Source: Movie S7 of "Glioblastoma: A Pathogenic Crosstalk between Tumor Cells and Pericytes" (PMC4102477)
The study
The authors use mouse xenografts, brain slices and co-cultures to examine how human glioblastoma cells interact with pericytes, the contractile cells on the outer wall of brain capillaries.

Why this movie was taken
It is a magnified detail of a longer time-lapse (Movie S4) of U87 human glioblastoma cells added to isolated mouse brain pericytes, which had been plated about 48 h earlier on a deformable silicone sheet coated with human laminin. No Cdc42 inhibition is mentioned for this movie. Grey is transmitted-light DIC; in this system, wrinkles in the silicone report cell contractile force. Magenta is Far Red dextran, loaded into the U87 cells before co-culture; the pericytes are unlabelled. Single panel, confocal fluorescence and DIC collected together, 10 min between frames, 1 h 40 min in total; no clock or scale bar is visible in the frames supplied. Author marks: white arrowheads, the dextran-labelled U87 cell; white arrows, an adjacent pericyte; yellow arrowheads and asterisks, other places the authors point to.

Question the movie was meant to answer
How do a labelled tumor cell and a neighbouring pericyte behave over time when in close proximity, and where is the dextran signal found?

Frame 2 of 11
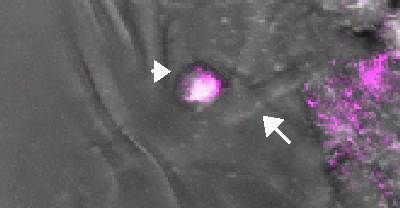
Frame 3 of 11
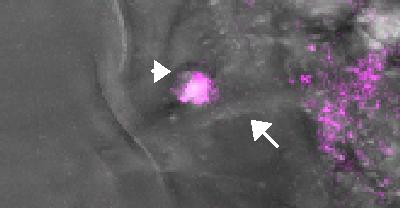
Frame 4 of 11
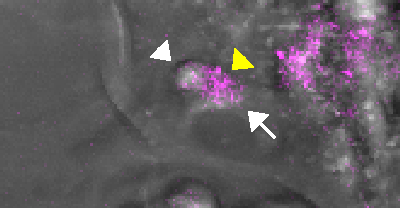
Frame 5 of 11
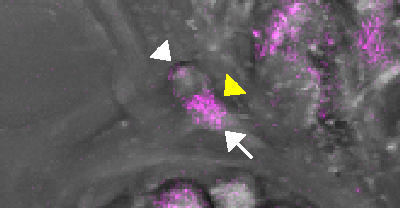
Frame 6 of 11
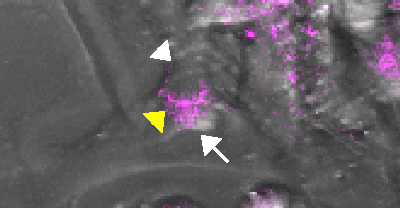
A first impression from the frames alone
Dextran leaves its compact store within one interval, leaving a nearly unlabelled refractile body that then disappears. Frames 1-3 show one dense dextran deposit inside a round cell. In frame 4 the label is a dimmer granular patch next to a smaller refractile body with only scattered label, and by frame 6 that body is no longer visible. Dextran does not readily cross intact membrane, so the change needs one of three things: movement of the vesicle-bearing cytoplasm into a protrusion, transfer into the neighbour, or extrusion of an emptied fragment. The inference worth testing is that the pale body is not the whole tumor cell but a nucleus-rich lobe or a remnant left behind. The switch is sudden after 20 min of stability, so something probably triggered it between frames 3 and 4.

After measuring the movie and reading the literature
"Merging" tumour cell may just be re-spreading
In this one event the tumour cell's dye really does shift from over its bright round body to beside it within 10 minutes, but the same cell and one neighbour show a similar arrangement at other times, so simple shape change could explain it, although passage of dye into the adjacent pericyte cannot be excluded.

What cannot be tested comes first. Nothing here marks pericyte membrane, tumour membrane, nuclei or lysosomes, so whether the dextran patch lies inside the tumour cell or the pericyte is undecided, and this is one event in one cell.

The change is real. In frames 1-3 dextran sits on a round refractile body; in frame 4 it is a granular patch beside a smaller pale body, and in frame 6 no body stands there. Details need correcting. Summed label does not fall (85k, 97k, 85k, 101k in frames 3-6), though clipping of a third to half of label pixels in frames 1-3 hides the true early total. The body still carries label in frame 4, is mostly unlabelled in frame 5 with a rim in 1 of 4 sectors, and fades in steps.

The parent movie gives context. All 11 frames match S4 frames 19-29, and S6 is its opening (4 of 4 frames tested). About two hours before the event the marked cell is a spindle with dextran beside its body (7.8 px apart, overlap 0.12; event 4.3 px, 0.17). By eye it then rounds, spreads at the event, rounds, becomes a spindle and rounds again. One neighbour shows separated label in 7 of 7 frames and later coincident label. So 2 of 2 tracked cells, both in this recording, show the layout outside the event.

Several measurements weaken this. Only 1 of 4 measured spindle frames before the event is as separated as the event itself. Label area hardly distinguishes rounded from spread frames, and its recovery may be a clipping effect. Summed label is lower afterwards than before, which bleaching, focus or transfer could each give. The label also settles on a ridge that was there first.

I commit, at 0.55, to one U87 cell re-spreading, with the pale body as its own label-poor lobe. That the lobe holds the nucleus is inference; Alexa 647 dextran does accumulate in late endosomes and lysosomes. Transfer or fusion stays at 0.25. The reader's 'remnant' and 'trigger' ideas gain no support.

The paper already shows this event in Fig 3N and calls it cytoplasmic transfer and coalescence; its supplement leaves fusion and phagocytosis undecided. What is new is only the frame-by-frame link to the parent movie and a plausible ordinary alternative for this single sequence. The double-labelled cells in other assays are untouched. Fig 2 and several supplementary figures were not opened.

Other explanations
1. Transfer into, or fusion with, the pericyte (authors' reading): 0.25. For: label settles on the arrowed ridge; lower label sum later; double-labelled cells in the paper's other assays. Against: the pericyte is unlabelled here; a similar side-by-side layout occurs 2 h earlier in the same cell and in a neighbour. 2. Phagocytosis of the tumour cell: 0.08. For: the authors say fusion and phagocytosis cannot be told apart; engulfment is described with Cdc42 inhibition. Against: no visible fragmentation, and the labelled cell appears to spread again. 3. A second unlabelled cell or debris overlapping in projection: 0.07. For: round refractile cells touch labelled cells in S4 and S6. Against: label on the body in frame 4, fading in place. 4. Extruded emptied remnant: 0.02. Against: no free refractile object seen in frames 6-8; one leaving between frames or out of focus is not excluded. Overlay and clipping explain much of the apparent dimming, not the separation.

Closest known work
Nearest: PMC4102477 (opened, the source): same event, same frames, read as merger. Left as new: linking S7 and S6 to S4 frame by frame and following the one cell before and after, giving an alternative that is not proven. PMC3200357 (opened): 10 kD Alexa 647 dextran accumulates in LAMP1 and Rab7/LAMP1 vesicles, so a vesicle clump is expected; no shape change studied. PMC2726631 (opened): label from implanted stromal cells found in 5-15% of macrophages; same caution on label as identity, but in vivo and not glioma. PMC10177553 (passages opened): 2023 review repeats the hybrid claim; no test of this movie in the passages. PMC3228695 (search listing only, not opened): amoeboid switch in glioma cells.

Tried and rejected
Label loss at frame 4: not shown, but not excluded because frames 1-3 are clipped. A sudden trigger: not supported, untested at 10-min sampling. One-step disappearance: rejected, it fades. Splicing or window drift: rejected, 11 of 11 frames. Label area or sum as a test of rounding: too weak, confounded by clipping. A first template match gave no output, replaced by checks. S4 tracking in frames 28, 30-32 and 34 not used because the mask was too small or joined faint neighbours. No further tests could be run: the call limit was reached.

